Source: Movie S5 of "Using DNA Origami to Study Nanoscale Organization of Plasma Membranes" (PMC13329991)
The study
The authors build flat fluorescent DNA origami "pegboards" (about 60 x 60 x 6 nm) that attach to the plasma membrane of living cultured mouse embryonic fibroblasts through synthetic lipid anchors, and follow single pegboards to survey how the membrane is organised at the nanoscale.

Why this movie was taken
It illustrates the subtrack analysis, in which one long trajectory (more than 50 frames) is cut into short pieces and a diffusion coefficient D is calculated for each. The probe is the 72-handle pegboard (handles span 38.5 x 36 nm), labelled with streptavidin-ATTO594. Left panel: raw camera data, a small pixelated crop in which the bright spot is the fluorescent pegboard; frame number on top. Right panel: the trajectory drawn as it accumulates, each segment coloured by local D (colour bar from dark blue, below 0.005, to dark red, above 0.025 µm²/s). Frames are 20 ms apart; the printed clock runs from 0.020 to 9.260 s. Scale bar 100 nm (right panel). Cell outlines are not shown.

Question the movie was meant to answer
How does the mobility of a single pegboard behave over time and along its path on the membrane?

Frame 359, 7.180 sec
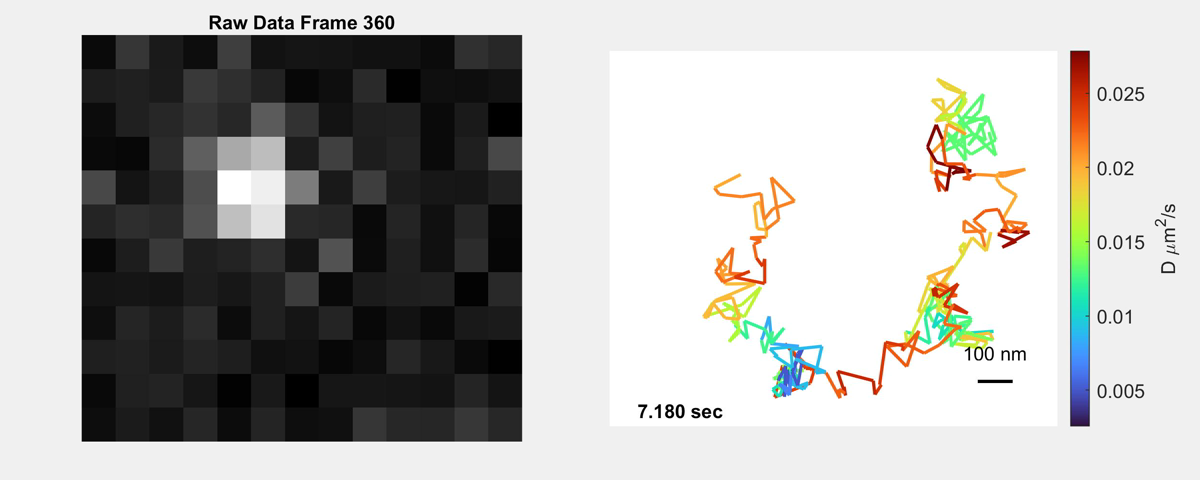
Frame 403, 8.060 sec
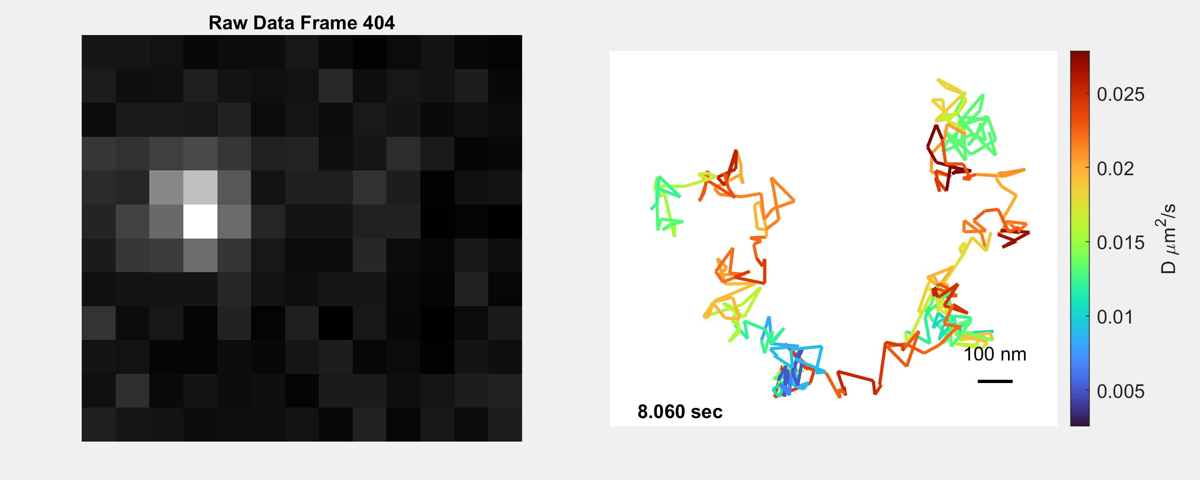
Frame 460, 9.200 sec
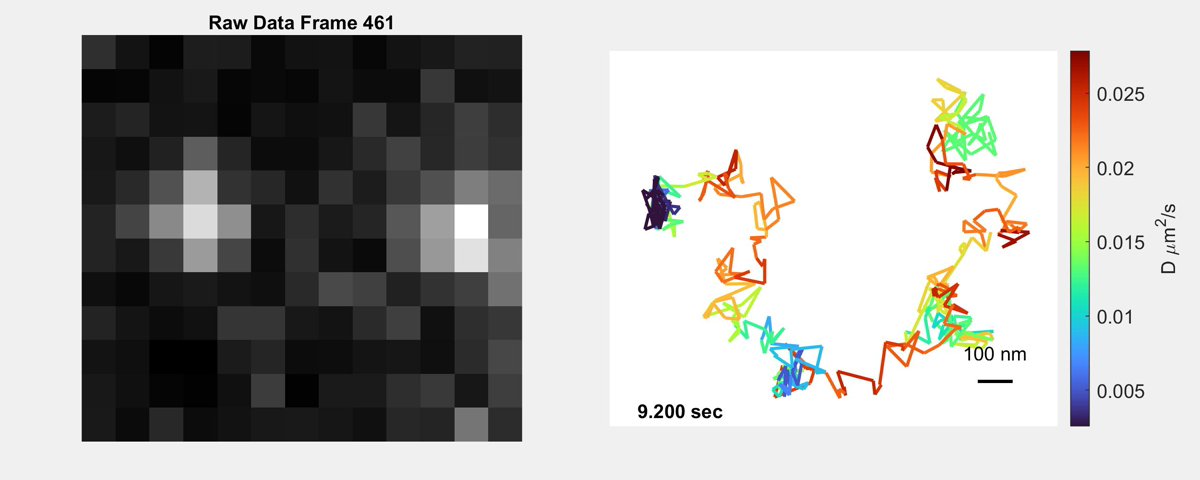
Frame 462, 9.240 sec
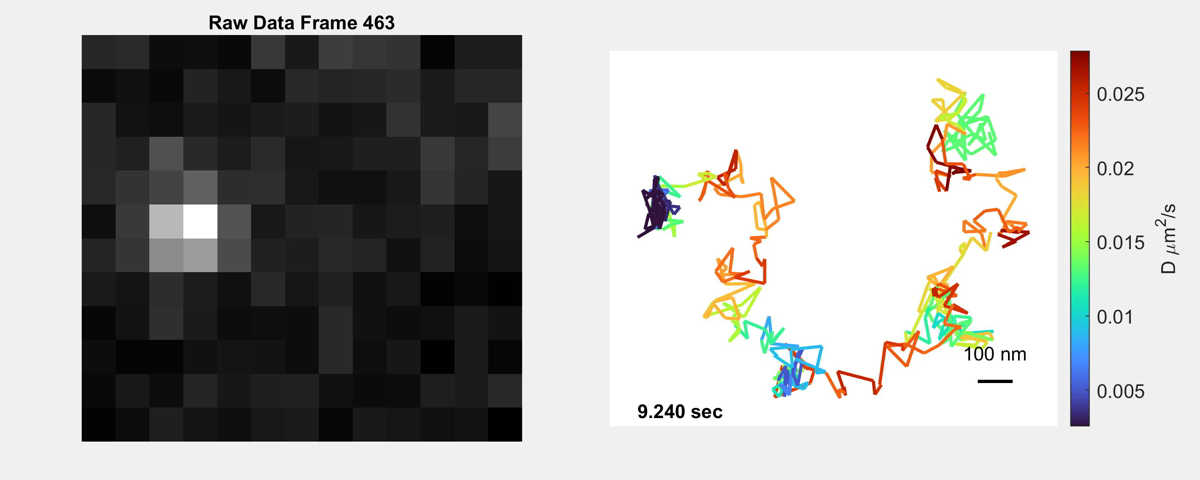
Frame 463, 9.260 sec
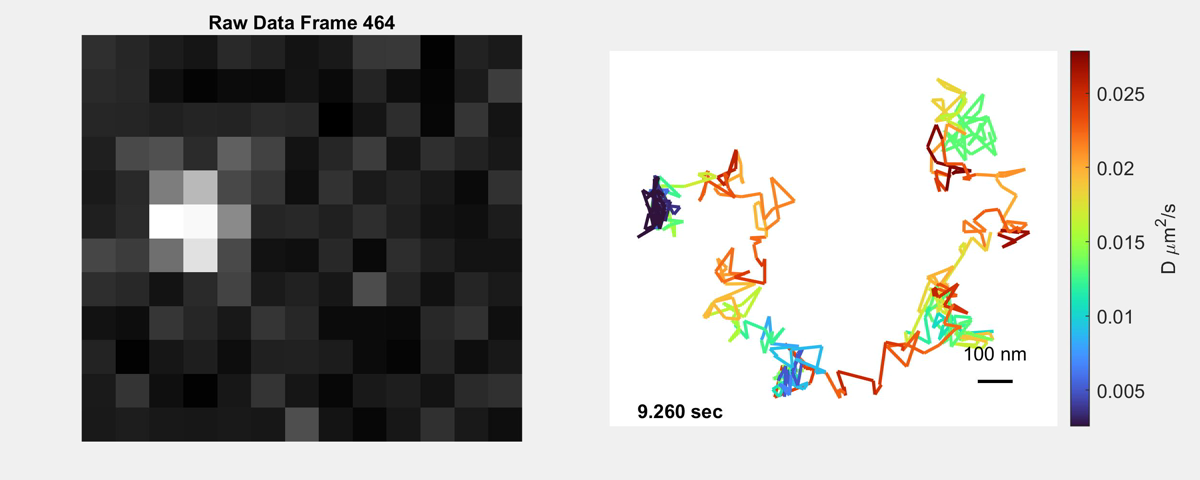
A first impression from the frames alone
The pegboard is held for at least 1.5 s at the end, with local D near 0.003 µm²/s, and no release is seen. Seen: from about 7.76 s the pegboard retraces a patch of roughly 110 by 160 nm. Local D falls from about 0.014 to 0.004 at 8.18 s and to about 0.003 µm²/s by 8.58 s. It is still held at 9.26 s, apart from one small excursion at 9.24 s. The earlier estimate is that only about 1-10% of constant-mobility tracks this long would reach so low a value, so this is the strongest case here for a real change of state. Inference: a picket corral, a sticky protein contact, or capture at a caveola or clathrin pit could hold a 60 nm plate at this scale. If a corral excludes the whole plate, it would be wider than the patch traced by the plate's centre. Nothing is labelled to choose between these.

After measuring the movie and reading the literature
Membrane pegboard ends in a small trap
After roaming for almost eight seconds, one DNA raft on a living cell stays in a spot about 0.1 µm across for the last 1.5 s, an event the authors already plot and label as confined in their own figure.

What holds the pegboard was not tested: nothing marks clathrin, caveolae or actin, and the apparently autoscaled display hides intensity. What can be said is that it stops roaming.

In this one track, re-localised in every raw frame, the board stays from about 7.76 s to the end at 9.26 s in a patch about 117 by 148 nm, or 128 by 178 nm with the last two frames; the drawn path agrees. The colours read about 0.014, then 0.0036 at frame 409, then about 0.0026. They fit a 50-frame centred window best, so the drop at 8.18 s is a delayed sign of arrest at 7.76 s, and the flat end is probably one estimate.

Low D alone is not convincing: constant-mobility walks reach my re-fitted end value somewhere in 8-65% of tracks. The spread is: so tight a 75-frame stretch occurs anywhere in at most 1.6%. The reader's conclusion stands, on different evidence.

Is the board stuck or caged? A fixed point with independent error does not fit: displacement squared grows 1.59-fold from 20 to 40 ms, which 0 of 3,000 simulated fixed points reach, and free slow diffusion fails on the plateau. But evidence also runs against a simple cage at unchanged mobility: it reaches that ratio in only 1.8-6.4% of simulations, the trap fit assigns zero localisation noise, and 0 of 80 held stretches in S2-S4 reach even 1.5. The board may move inside its trap, perhaps more slowly, or its label centre may wander on the 60 nm plate. I cannot separate these.

Roaming followed by a hold recurs in 5 of 26 long tracks in S4 and 4 of 14 in S3, against 0 of 7 in S2; a looser D test found 1 of 9 in S2. The direction agrees with the paper's Figs 1f and 2e, but the counts are small and come from one movie per design.

The paper already shows this event. Movie S5 is Fig 3a, and the end is magenta region 11 in Fig 3b, unbolded because it is not embedded between free stretches. Its population has a mean confinement radius of 48 nm and mean duration of 0.76 s with a long tail, so this hold is ordinary. Figs 1, 2 and 4 were also viewed. Similar arrests of about 0.4-1.9 s are known for GPI-anchored proteins, and 100 nm lipid compartments with about 10 ms stays. What is left is a chance test in favour of confinement: a small analytical check, not a new finding.

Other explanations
1. Chance in a constant-mobility walk. For: equally low windowed D occurs somewhere in 8-65% of simulated tracks. Against: Rg75 this tight in at most 1.6%. About 4%.
2. Fixed board plus independent localisation error. For: the paper's 33 nm error alone gives Rg75 of 41-51 nm. Against: 0 of 3,000 simulations reach the ratio. About 5%.
3. Pinned board whose label centre wanders by rotation or dye exchange over its 12 biotin sites, or correlated localisation error. For: would give correlated jitter of tens of nm, and no cage model fits well. Against: held S4 boards carry the same label without a ratio this high (0 of 47), though their noise may differ. Not testable here. About 25%.
4. Slower free diffusion without walls. For: lower noise-fixed D. Against: D 0.004 reaches the ratio in 0.03%; D 0.008 reaches the plateau in 0.13% and Rg in 0.8%. About 3%. Slowing combined with caging is not excluded, but it too meets all three criteria in only 0.07%.
5. Clathrin pit or caveola capture, picket corral, sticky protein contact: cannot tell. Nothing labelled; display maximum is 255 in every sampled frame, as with per-frame autoscaling.
6. Tracking or display artefact: two routes agree and spot width is steady. Under 3%.

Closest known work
Nearest: PMC13329991 (source, opened): same track, same event, plotted and classed as confined. Left over is only a chance test and a within-hold analysis.
- PMC5691105 (passages opened): ATTO594-labelled prion protein and Thy1 arrest temporarily, corrected lifetimes about 0.4-1.9 s (Table 3a), areas 24.2 and 3.5 nm in diameter (abstract); also cites CD59 cluster arrests of 0.57 s in about 50 nm areas. Same kind of event; different probe, tighter area.
- PMC12597221 (passages opened): lipid compartments of 100-110 nm with stays of about 10 ms. Similar size, roughly 150 times shorter stay.
- PMC9320997 (passages opened): confinement detection and its false positives in random walks. Same test logic, other molecules.
- PMC6086833 (abstract only): receptor stays in domains of about 36 nm radius, ms-long.

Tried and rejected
- Low D as proof of a state change: rejected (8-65% of constant-D tracks).
- My earlier view that the board keeps nearly its free mobility in the hold: withdrawn as a claim. Same-D cages reach the ratio in 1.8-6.4%, and 0 of 80 held stretches elsewhere do. The mean squared 20-ms step is 20% below the earlier value, and only 2.6% of earlier 74-frame windows are as low.
- My earlier comparison with only the 22 tightest S4 stretches was one-sided; replaced by all 47, including 23 with Rg 40-60 nm (median ratio 1.11).
- Covariance estimator (hold D 0.016-0.019): biased by confinement and noise.
- Noise-fixed Brownian D of the hold runs from 0.019 to 0.004 as assumed noise goes from 15 to 25 nm: cannot decide.
- Intensity as a sign of internalisation: not readable.
- First simulation run returned nothing; rerun as a check. The preprint could not be opened.

